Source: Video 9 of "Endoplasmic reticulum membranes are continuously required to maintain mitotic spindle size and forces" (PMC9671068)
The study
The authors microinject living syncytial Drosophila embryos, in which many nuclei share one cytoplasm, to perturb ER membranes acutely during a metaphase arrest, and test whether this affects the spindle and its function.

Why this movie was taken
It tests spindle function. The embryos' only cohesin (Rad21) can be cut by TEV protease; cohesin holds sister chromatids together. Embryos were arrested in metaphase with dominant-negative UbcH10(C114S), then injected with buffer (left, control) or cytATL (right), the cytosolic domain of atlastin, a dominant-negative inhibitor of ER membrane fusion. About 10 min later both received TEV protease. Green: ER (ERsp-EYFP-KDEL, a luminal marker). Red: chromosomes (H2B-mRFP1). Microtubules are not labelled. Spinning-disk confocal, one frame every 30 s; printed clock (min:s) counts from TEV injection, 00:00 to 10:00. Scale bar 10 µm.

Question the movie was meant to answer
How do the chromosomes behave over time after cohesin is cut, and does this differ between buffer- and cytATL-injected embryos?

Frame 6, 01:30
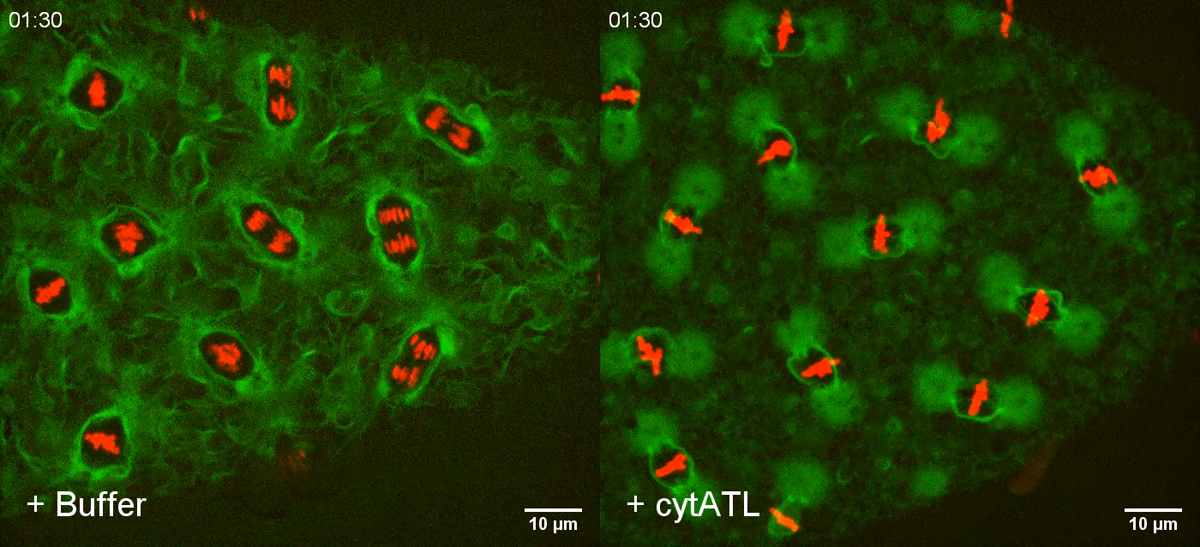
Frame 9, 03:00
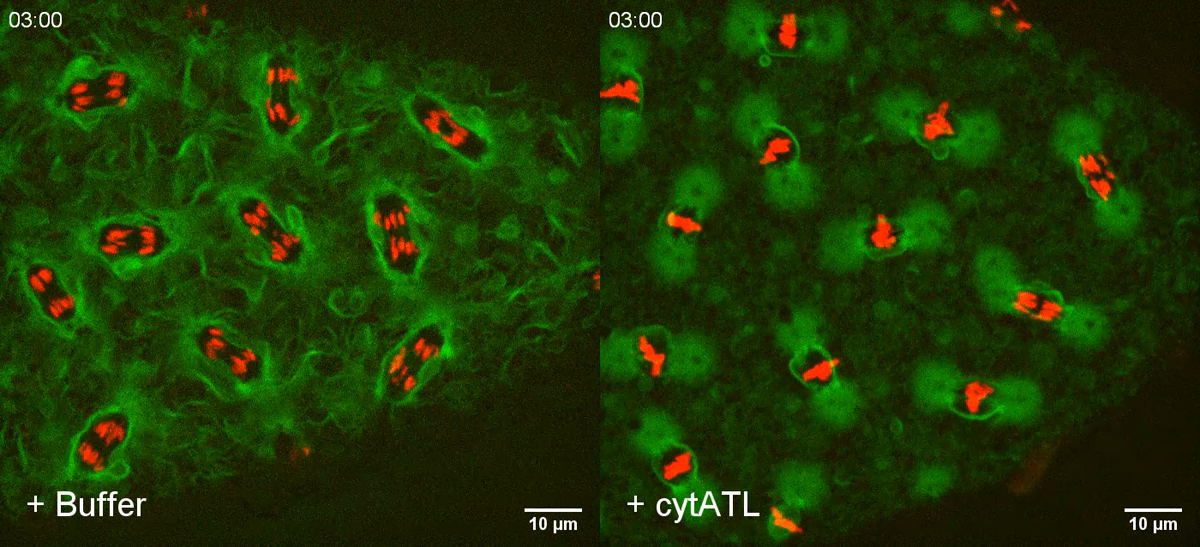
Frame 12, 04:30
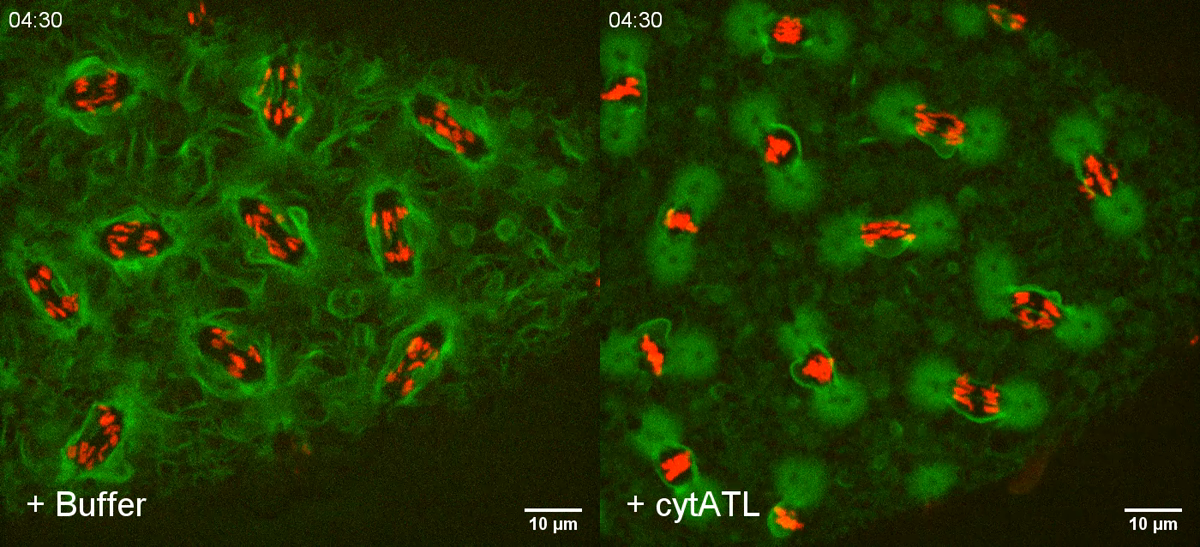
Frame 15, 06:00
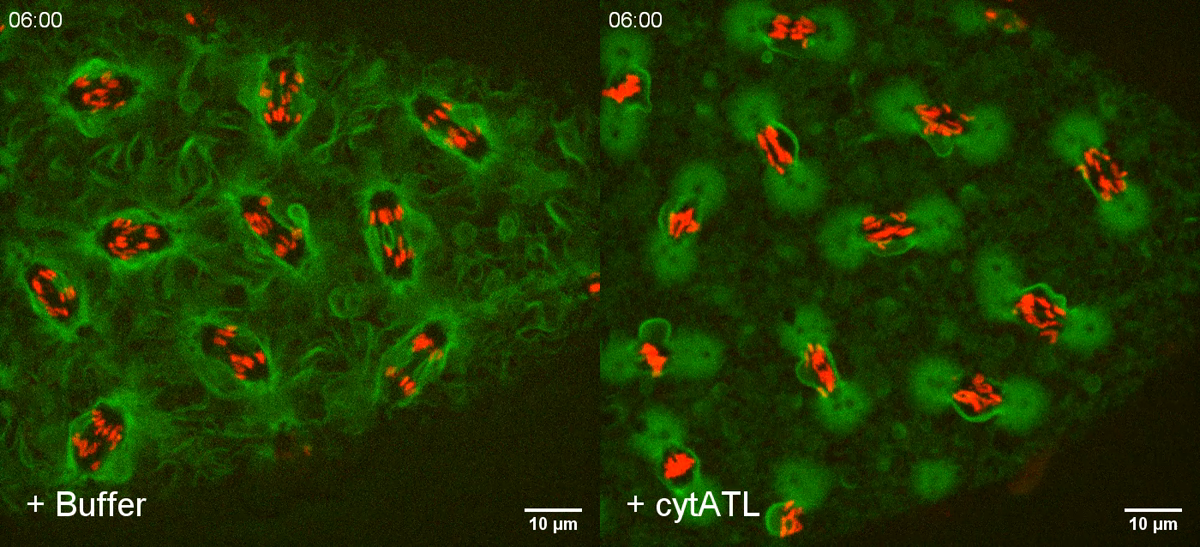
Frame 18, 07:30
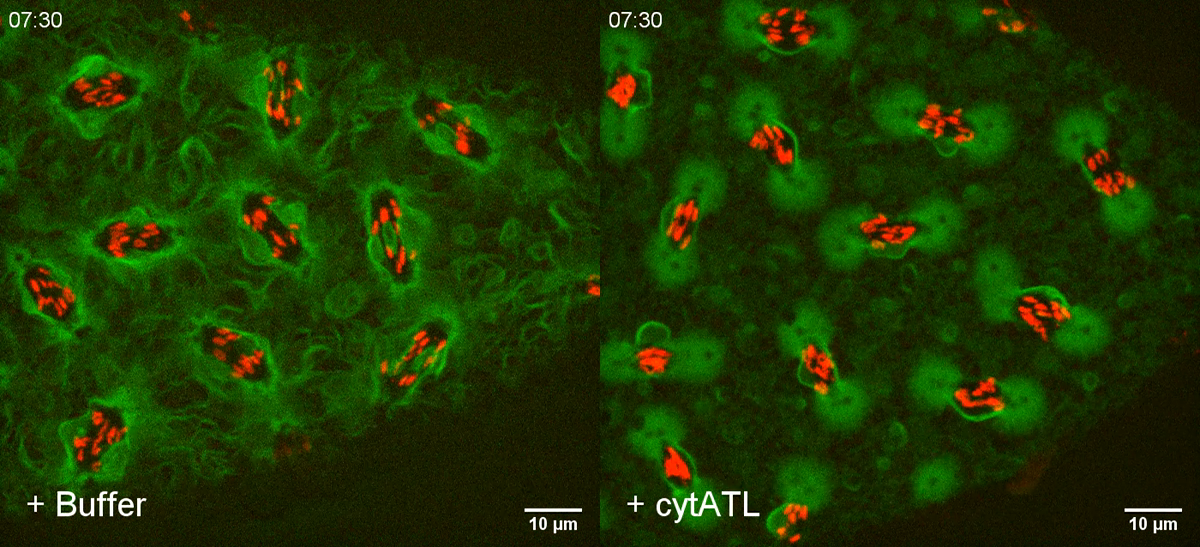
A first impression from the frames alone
Smaller separation and fewer clear middles in cytATL may come from scaling to a shorter spindle. Seen: sets reach 4.2-5.8 µm apart in cytATL and 5.7-7.0 µm in buffer. The ER-free zones after splitting are about 8 µm and 10-12 µm. As a fraction of that zone the separations are similar, at roughly 0.5-0.7 in both. Inference: chromatids have a fixed length, so a modest drop in centre-to-centre distance removes most of the visible gap. This could produce the large difference in clear-middle frames (about 5% against a third) without weaker pulling or less stable attachment.

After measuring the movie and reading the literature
Shorter spindles only partly explain filled spindle middles
In one fly embryo with disrupted membranes around its spindles, split chromosomes ended up closer together and rarely left a clear gap; a shorter spindle can account for part of this, but the chromosomes in each half were also more spread out, for a reason not yet tested.

After cohesin is cut, sister chromatids in the control embryo move apart and leave a dark gap. With the ER disrupted by cytATL they move less far and the gap is rare. The reader proposed that a smaller spindle alone does this, because chromatids keep their length.

Three tests this claim needs cannot be run here: spindle length after TEV (no tubulin), spindles shortened with an intact ER, and replicate embryos.

The observation mostly holds. Peak separation is 6.3 µm in 10 buffer nuclei and 5.0 µm in 11 cytATL nuclei. Middles are clear for at least half of the early frames in 10 of 10 buffer nuclei but 2 of 11 cytATL nuclei, or 4 of 11 with a stricter mask. The claimed similar fraction of the ER-free zone does not hold: it is 0.50 against 0.64, with a doubtful ruler. Tubulin in Video 6 gives a length ratio of 0.79, near the separation ratio. Shorter distance is thus consistent with a shorter spindle, which the authors already say, together with slower movement.

Whether shortening alone removes the gap is another matter. Sliding real buffer sets together by the tubulin ratio leaves 45% of frames clear against 18% observed, or 73% against 34% with the strict mask. Sliding further, until the gap frequency fits, makes the chromatin too short overall: 6.6 against 7.5 µm. At equal reach, 9 of 9 buffer nuclei are mostly clear against 0 of 9 in cytATL, though 5 of 9 with the strict mask. Each set is more spread than the buffer median in 10 of 11 cytATL nuclei. In Video 10, 9 of 9 cytATL nuclei clear in anaphase; four were caught at only 3.7-4.6 µm separation, with middles nearly or fully empty.

Some results go the other way. At equal centre-to-centre separation both conditions clear equally, a partly circular test. At a ratio of 0.75 the first-mask gap difference loses significance. Speed divided by pre-TEV zone length does not differ.

The cause of the spread is untested. Splitting sweeps four times more slowly across the cytATL embryo, so poor TEV delivery could make cleavage ragged, although early and late nuclei are equally spread. Less coordinated pulling or embryo variation is equally open.

The paper opened as nearest, PMC9671068, plots distance, speed, onset, area and spindle length. I found no normalisation or gap count there. Verdict: scaling is partly published and probably real, but as rigid shortening it does not fit these two embryos completely.

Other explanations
(a) Pure geometric scaling (the reader's version), 25%. For: equal gap probability at equal separation; the 0.62 zone ratio would suffice for gaps. Against: no single factor fits gaps and reach together.
(b) Slower or lower TEV delivery, ragged cohesin cleavage, 25% as a contributor. For: onset sweeps across the embryo (rho -0.91 buffer, -0.98 cytATL), 12 vs 47 s per 10 µm; 20-80% rise 1.2 vs 1.7 min, p=0.03; disjunction needs over 80% cohesin loss (PMC6168270). Against: the 5 early and 6 late cytATL nuclei are equally dispersed (SD 1.07 vs 1.03) and rarely clear (0.13 vs 0.16). A dose effect on the whole embryo is not excluded and needs a TEV-dose series.
(c) Weaker or less coordinated pulling, 30%. For: extent speed 5.5 vs 3.3 µm/min, p=0.0006. Against: speed over pre-TEV zone length 0.58 vs 0.52, p=0.22; the paper finds equal oscillation and equal anaphase speed. 30-s frames cannot separate speed from staggered starts.
(d) Projection, tilt or mask artefact, 10-15%. For: the strict mask halves the equal-reach contrast; plane or projection is not stated. Against: direction survives both masks.
(e) Chance difference between two embryos: not excludable for the dispersion; the distance difference is published at N=5 embryos.

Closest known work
Nearest: PMC9671068 (opened), the same experiment; reports shorter distance and attributes it partly to shorter spindles. Left as new: only the test of whether shortening suffices for the lost gap, and the wider within-set spread, in one embryo each. PMC6168270 (passages opened): TEV cohesin cleavage in metaphase-arrested fly embryos, over 80% loss needed for disjunction; no ER or spindle-length change. PMC12632992 (passages opened): in C. elegans spindle length scales with cell size while chromosome separation is largely independent; real anaphase, no ER perturbation. Search listings only, not opened: PMC5192431, PMC5372008, PMC3080273. Seven searches found nothing on gap visibility as separation minus chromatid length.

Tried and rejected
Free-axis 4-to-6 µm rise time (1.2 vs 4.6 min): rejected, since the free axis made unsplit plates jump to about 4.3 µm; fixed axis gives 1.2 vs 1.7 min. Equal centre-to-centre separation as a geometry test: partly circular. ER-free zone as a post-split ruler: chromatin extends beyond it in cytATL. Aster-to-aster distance: poles detach in cytATL. Dispersion caused by late TEV arrival within the embryo: no relation to onset (rho -0.41, p=0.21). Chromatid length: not measurable, chromatids overlap; so the reader's 'gap predicted by separation minus chromatid length' was replaced by the rigid-shift simulation.

